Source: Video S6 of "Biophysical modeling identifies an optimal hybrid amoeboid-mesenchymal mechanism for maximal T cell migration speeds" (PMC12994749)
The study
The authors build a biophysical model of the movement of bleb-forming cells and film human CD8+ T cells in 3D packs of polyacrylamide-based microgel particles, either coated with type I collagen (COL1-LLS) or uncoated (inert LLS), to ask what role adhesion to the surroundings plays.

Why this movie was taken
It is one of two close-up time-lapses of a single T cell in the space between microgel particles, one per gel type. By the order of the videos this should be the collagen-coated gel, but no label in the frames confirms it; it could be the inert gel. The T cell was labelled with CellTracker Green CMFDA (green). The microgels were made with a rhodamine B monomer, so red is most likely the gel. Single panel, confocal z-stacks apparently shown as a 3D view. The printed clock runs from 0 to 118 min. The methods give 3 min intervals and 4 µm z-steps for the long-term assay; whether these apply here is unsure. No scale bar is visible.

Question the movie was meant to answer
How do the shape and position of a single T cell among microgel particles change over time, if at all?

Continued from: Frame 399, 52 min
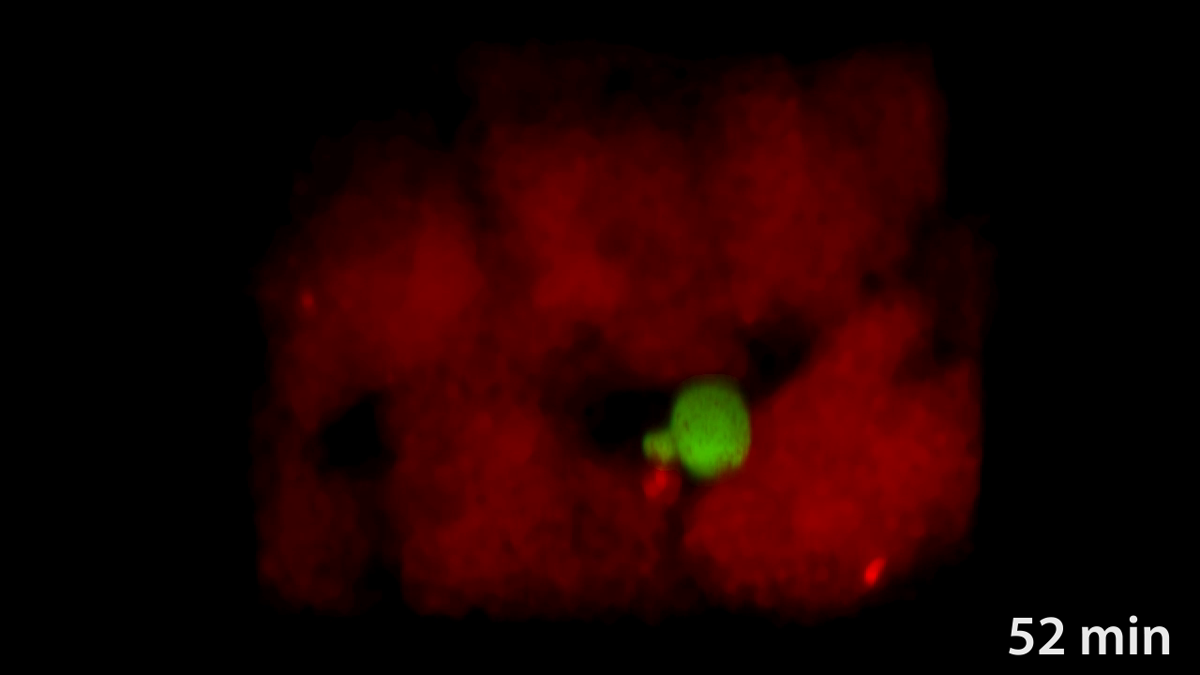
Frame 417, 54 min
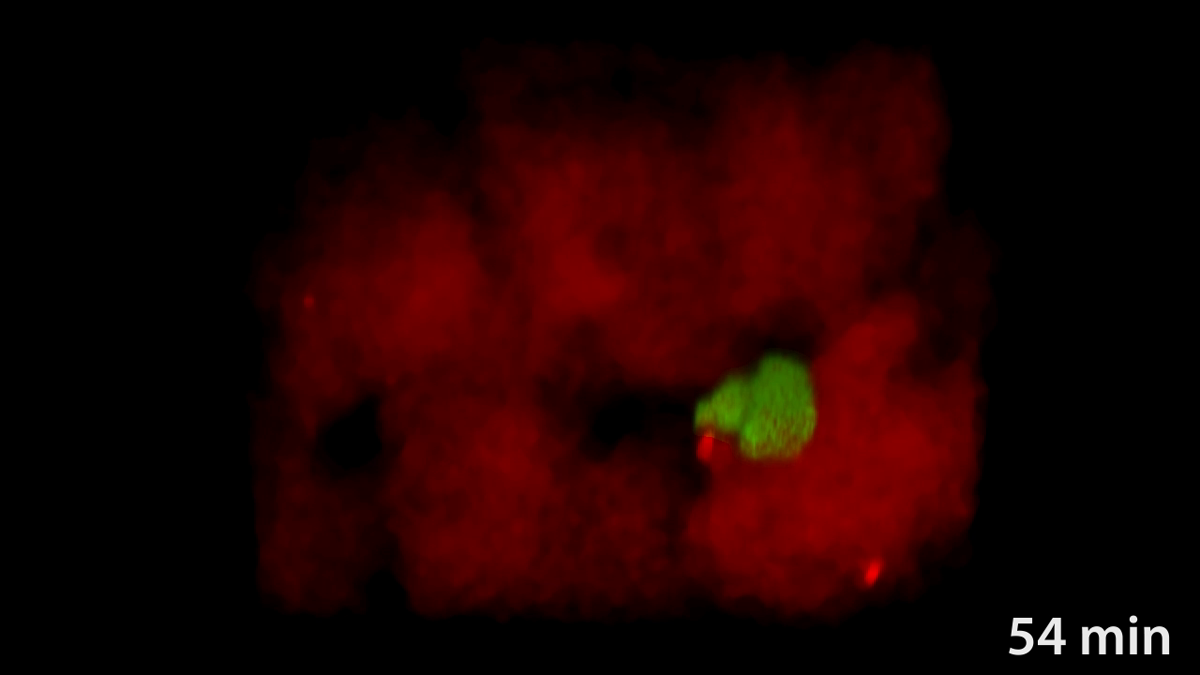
The T cell reverses once more and re-enters the narrow gap, so the retreat I called giving up was only a brief detour. It first loses its rounded shape and competes with itself: the rear knob becomes a slender arm, while one lobe swells below it and another widens along the large particle. The lower lobe is then withdrawn as the particle-side lobe broadens, as if cytoplasm were squeezed from a losing bleb into the winning one.

This time the front advances while the rear arm holds its place; only later does the rear draw in, leaving a broad front and a short, knobbed tail. The cell shifts by over half its former rounded diameter past stationary particles. A uropod-like rear with myosin contraction probably pushes the contents forward. The debris follows the arm through its swings, further supporting a membrane attachment. Integrins, friction or bracing between particles could each supply the grip.

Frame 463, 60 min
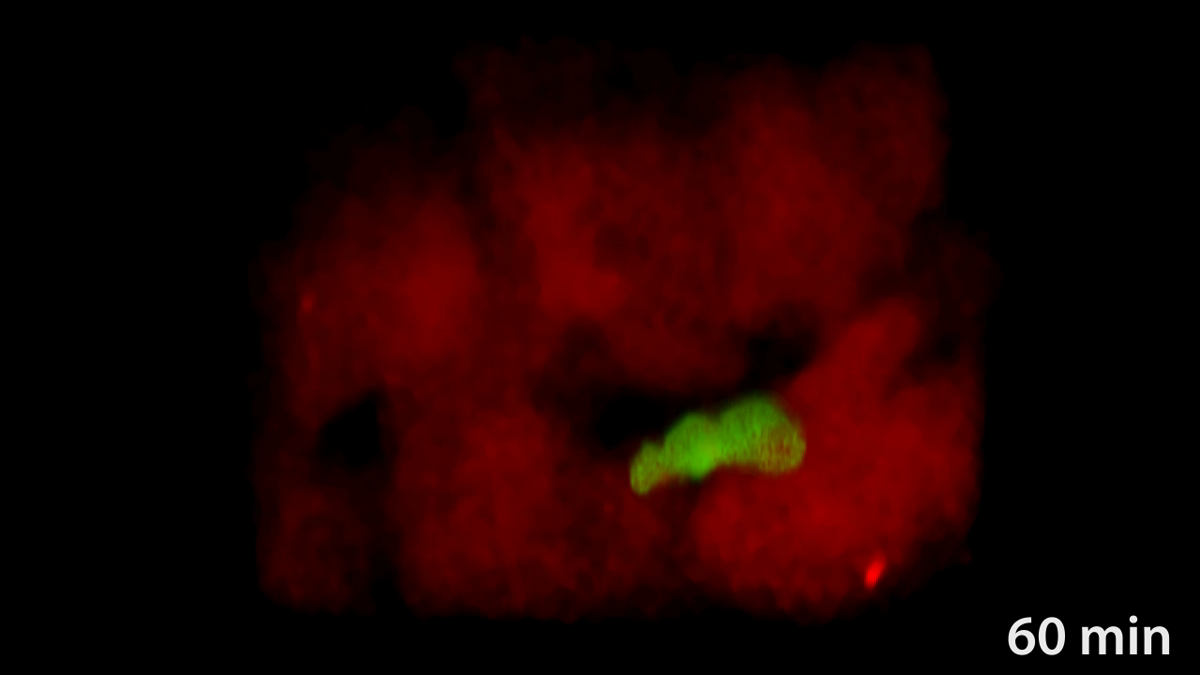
The T cell reverses its polarity again: the short tail becomes the extending end, and the cell backs out of the narrow gap while stretching to about 1.5 times its former length. By 56 min this arm has lengthened along the neighbouring particles toward the large pore, while the bulky end has barely moved. By 58 min the arm carries a swollen middle lobe and a terminal knob, separated from the bulky end by a tight neck. Cortical contraction in the bulky end probably pumps cytoplasm through this neck, which could be a contractile ring or mark the nucleus.

The bulky end briefly swells a lower lobe, then shrinks away from the gap, and the neck widens by 60 min as volume spreads along the cell. I was wrong to treat the arm as a settled uropod-like rear. The debris stays at the arm's tip until 56 min, then disappears, so it was lost or hidden by the cell. The far end's persistence suggests bracing or grip, but not which.

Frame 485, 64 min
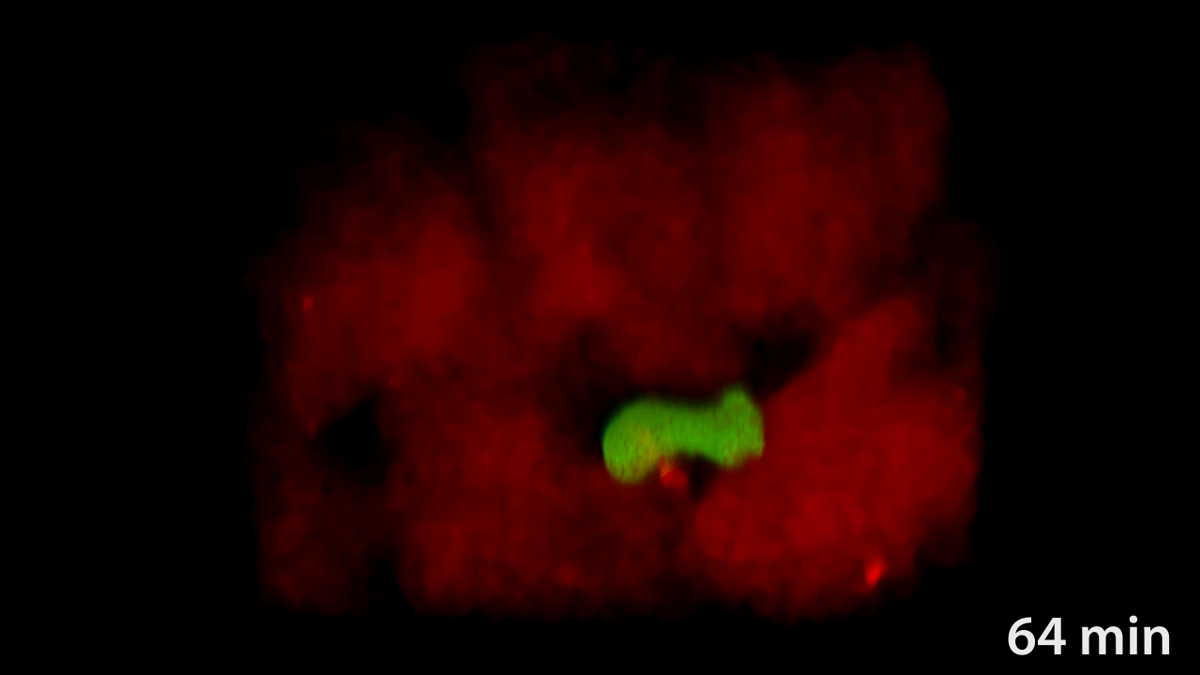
The T cell commits its volume to the end facing the large pore and backs further out of the narrow gap. Between 60 and 62 min the tapered tip inflates into a rounded lobe while the bulky end slims, as if contraction squeezed cytoplasm through the body's two necks. By 64 min the tip and middle lobes have fused into a broad head, the neck between them gone. That neck was therefore a transient constriction, more like the crease at a bleb's base than a lasting ring. The rear draws in mostly after 62 min and by more than the front advances, shifting the cell about a fifth of its length past stationary particles. Myosin probably drives this retraction, and a small bleb-like knob now caps the rear.

The debris reappears in the crease behind the head, so it was probably hidden, not lost. It stays nearly in place as the front passes, which could mean it slides rearward on a flowing cortex or is held by the surroundings. Integrin grip remains untested.

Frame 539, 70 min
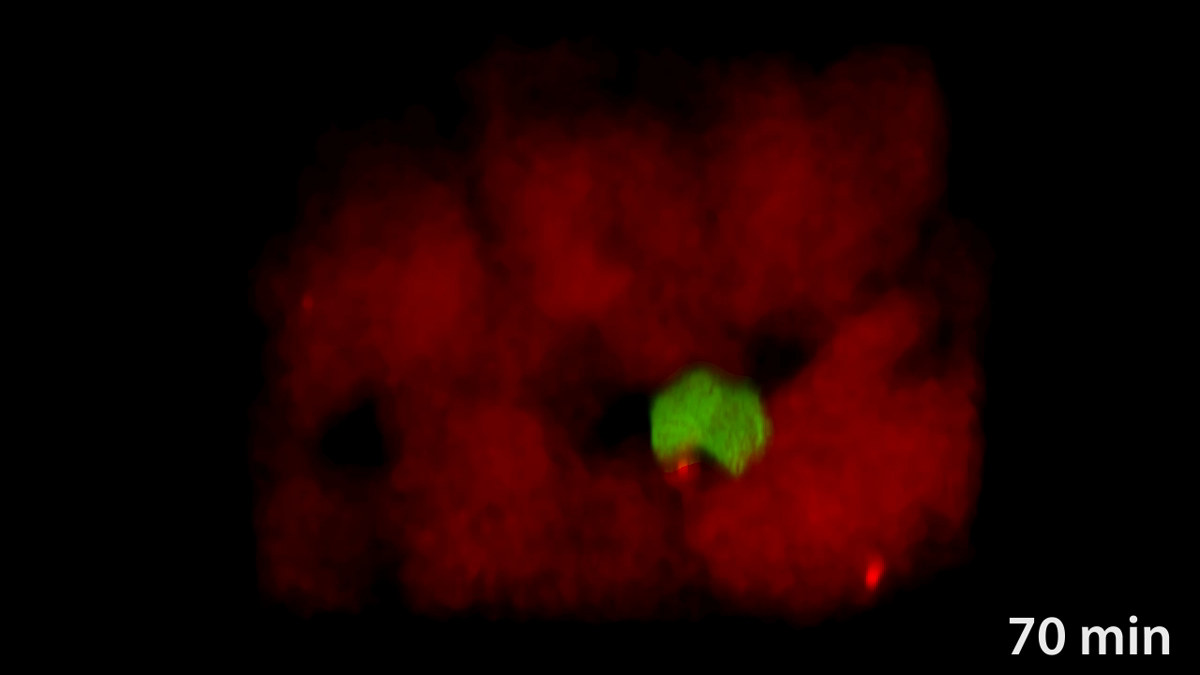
The T cell finishes pulling in its rear, then reverses and moves back toward the narrow gap, so my statement that it had committed to the large pore held for only a few minutes. From 64 to about 68 min the rear shrinks to a knobbed tail and is absorbed into a near-round body, while the edge facing the pore hardly advances. Myosin-driven contraction probably gathers the contents, but with no net push at the front.

By 68 min a broad lobe swells where the tail vanished. It becomes a rounded knob by 70 min, then the opposite end draws in and volume fills this new front, shifting the body by over half its rounded diameter. Bleb expansion at a freshly contracted rear could explain this switch, though actin-driven growth is possible.

The debris stays nearly in place until a small late shift toward the gap, which weakens firm membrane attachment; it may slip along the cell or be held by the surroundings. Grip during the advance could be integrin- or friction-based.

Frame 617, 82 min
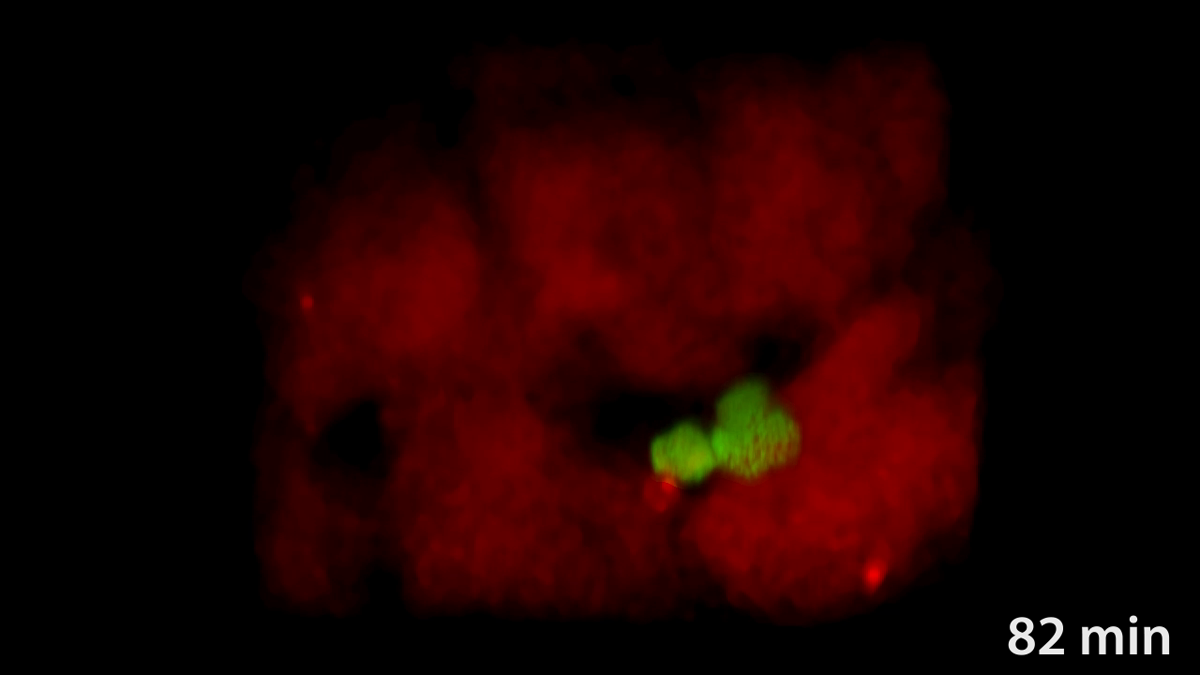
The T cell keeps its rear in place and builds a larger front against the large particle, gaining about a fifth of its length in roughly 10 min. It begins with a setback: by 72 min the front draws in and the body becomes compact. It then stretches obliquely, and by 76 min a neck separates a small rear lobe from a bulkier front. At 78 min the front thins into pointed corners along the particle, too sharp for typical blebs, so they may be actin-driven or locally held. The neck then widens briefly, and by 80 min the front has rounded up and broadened, perhaps refilled through the neck by myosin-driven pressure.

The neck tightens again by 82 min, giving an unequal dumbbell. It re-forms in nearly the same place, so a pinch beside the particle is again plausible, as are a contractile ring or the nucleus; cytokinesis is not excluded, though this and earlier necks reopened. The debris stays at the held rear lobe, so it cannot distinguish membrane attachment from trapping. Wedging, friction or integrins could anchor the rear.

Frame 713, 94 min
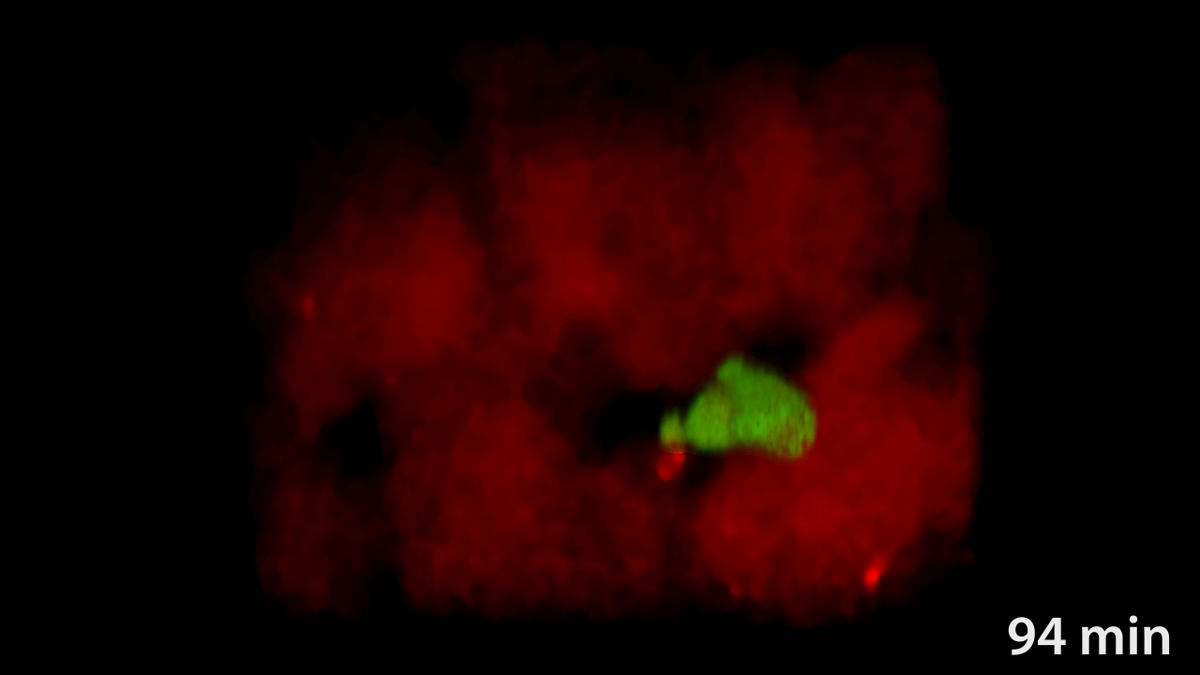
The T cell takes its front back into the rear, then rebuilds it in nearly the same place. By 84 min the neck widens as the front shrinks and the rear lobe swells. By 86 min the cell is one compact ovoid whose rear edge has hardly moved. Contraction of the front cortex probably drove cytoplasm back through the neck. This reopening argues against cytokinesis and weakens my suggestion of a lasting pinch beside the particle.

At 88 min a lobe, set off by a crease, pushes into the narrow gap, and by 90 min the body elongates behind it. By 92 min the front breaks into several blunt lobes against the large particle, while the rear thins to a knobbed tail; the lobes then largely merge by 94 min. Volume has thus moved forward, but the leading edge gains only about a tenth of a cell length over 12 min.

The debris stays at the rear tip and shifts with the tail late on, which favours membrane attachment. The tail's slow release suggests a hold, by integrins, friction or wedging.

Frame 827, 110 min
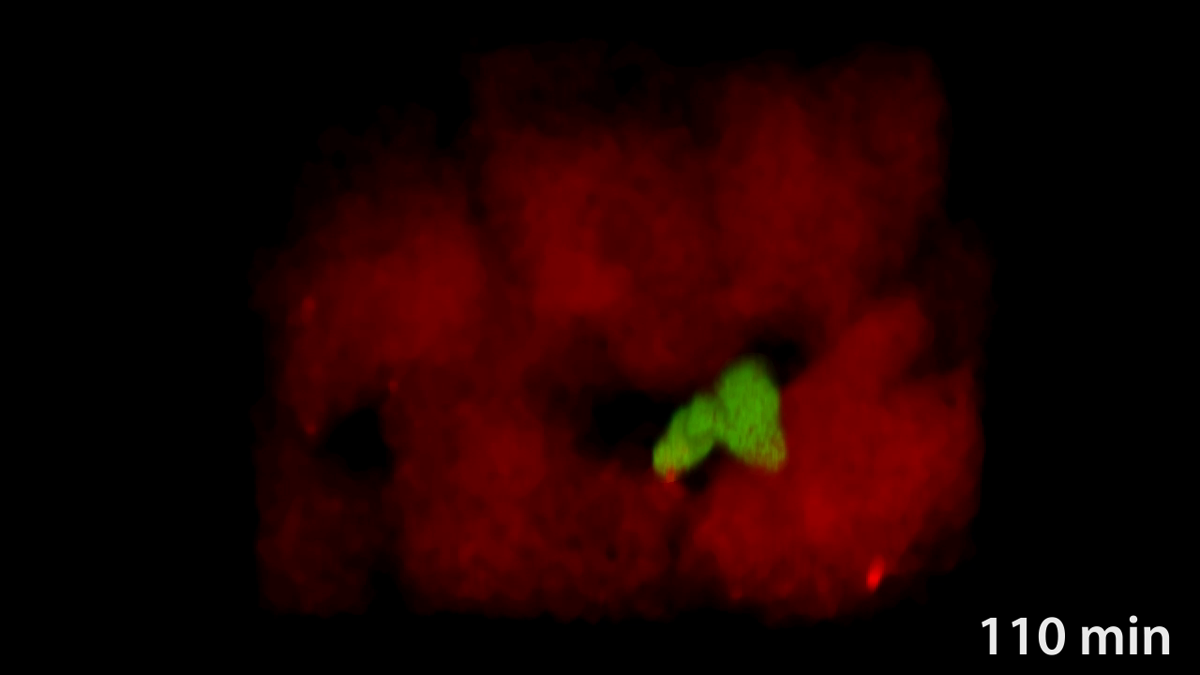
The T cell stalls as an unequal dumbbell: its rear stays anchored while its front gives ground, so the tail I described as slowly releasing has not let go. At 96 min a neck divides a rounded front from a smaller rear lobe, but within a minute or so it widens and then tightens again, and by about 102 min it is a slender bridge. At about 104 min it opens once more and the cell becomes a broad arch. The front draws away from the narrow gap, by roughly a fifth of the cell's length overall, while the rear thickens. Cortical contraction may be squeezing cytoplasm backward, though rotation in depth could also slim the front.

At 106 min the front stands upright and almost separate from the rear; by 110 min a small lobe fills the junction and the halves look joined again. The repeated opening and closing argues against a division attempt and suits a reversible contractile constriction, the nucleus or a crease between lobes; the dye cannot tell.

The debris barely moves and is partly covered as the rear swings over it. Integrins, friction or wedging could hold the rear.

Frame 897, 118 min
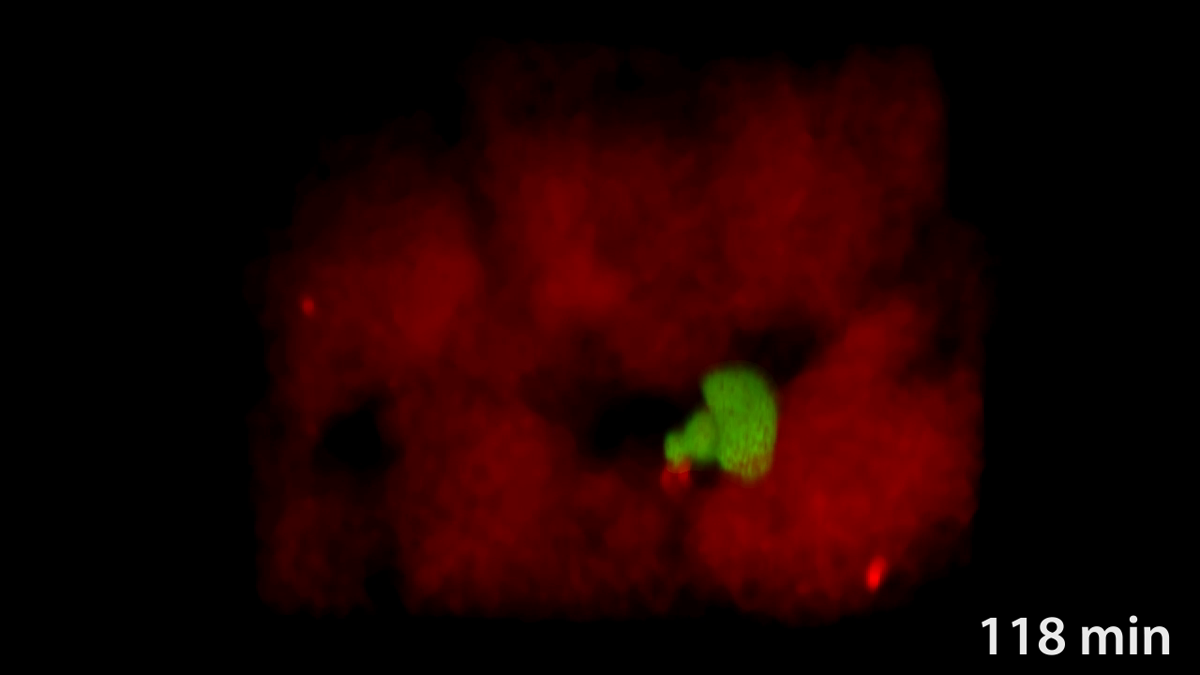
The T cell undoes its dumbbell, pools its contents into one body, then rebuilds a large front and thin tail almost where they were. The front first slumps along the large particle, and by 112 min the neck has opened into a smooth arch. By 114 min the rear is broad, as if front contraction had driven cytoplasm backward, and a short point beneath it, too sharp for a typical bleb, disappears by 116 min. This is a fuller reopening than the earlier ones and again speaks against division; a reversible contractile constriction or nuclear position still fits.

A small particle-side knob then appears and is absorbed, bleb-like, as volume moves toward the gap and the rear thins. By 118 min a neck and knobbed tail have returned. The rear draws in by only about a tenth of a cell length and the front gains nothing lasting. The tail and debris have stayed near one spot since about 70 min, so continuing shape change without rear release yields little travel. Integrins, friction or wedging could explain that hold.

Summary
The T cell continually reshapes itself by moving its contents between lobes, but stays in one pore among static particles. Its rounded knobs and repeated rounding fit myosin-driven pressure blebbing, although cortex, actin and myosin were not labelled. From 0 to 8 min it merges its lobes into a compact body, and by 16 min it has turned toward the large pore. Around 22 min it releases its tail and moves deeper into that pore within about two minutes. From 26 to 40 min rival lobes largely cancel out. From 40 min it returns toward a narrow gap, then reverses repeatedly between 50 and 70 min, rounding to a near-sphere with one knob at 52 min. From about 70 to 118 min its rear stays near one spot while its front swells, empties and reforms beside the large particle. Travel comes mostly when the rear retracts after volume has moved forward; without release, shape change yields little displacement.

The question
The movie answers the descriptive question clearly within its limits. The T cell changes shape throughout: lobed at 0 min, two-lobed at 22 min, near-spherical at 52 min, broad and notched at 70 min, and front-heavy with a knobbed tail at 118 min. Its position shifts back and forth: about two-thirds of its starting length toward the pore by 22 min, about one full starting length at its farthest near 38 min, then back, leaving a net shift of roughly a third of that length. Rotation in depth, partial hiding by gel and the missing scale bar limit measurement; the clock ticks in 2 min steps, but the cell changes several times within each step. It does not answer the adhesion question. The companion close-up, from a turning viewpoint, shows another T cell crossing much of its field within an hour, so staying in one pore is not the rule for both cells. However, neither close-up is labelled for coating, and one cell each cannot separate integrin grip from friction or wedging.

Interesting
1. The T cell probably picks up a loose object. The bright speck lies apart from it and motionless until the cell touches it at 22 min. It then moves with or beside the cell, up to nearly half the cell's starting length toward the gap at 54 min, while the gel stays fixed, and it sits under the rear knob at 52 and 118 min. It may be a gel fragment, tethering the rear or merely stuck. I am confident of the contact and of the dragging, not of the cause. Integrin blockade, or coated and uncoated beads, would test it.

2. The cell forms necks that reopen, as at 82–86, about 97, about 104 and 110–112 min, which argues against division. They may be contractile rings, nuclear constrictions or bleb creases. I am confident of the reopening, unsure of the mechanism. Nuclear, myosin and F-actin labels would distinguish these.

3. Former rears become fronts, at about 56 and 68 min. A freshly contracted rear might bleb easily because its cortex tears. This is speculative; imaging cortex and membrane, with laser ablation or low-dose blebbistatin, would test it.

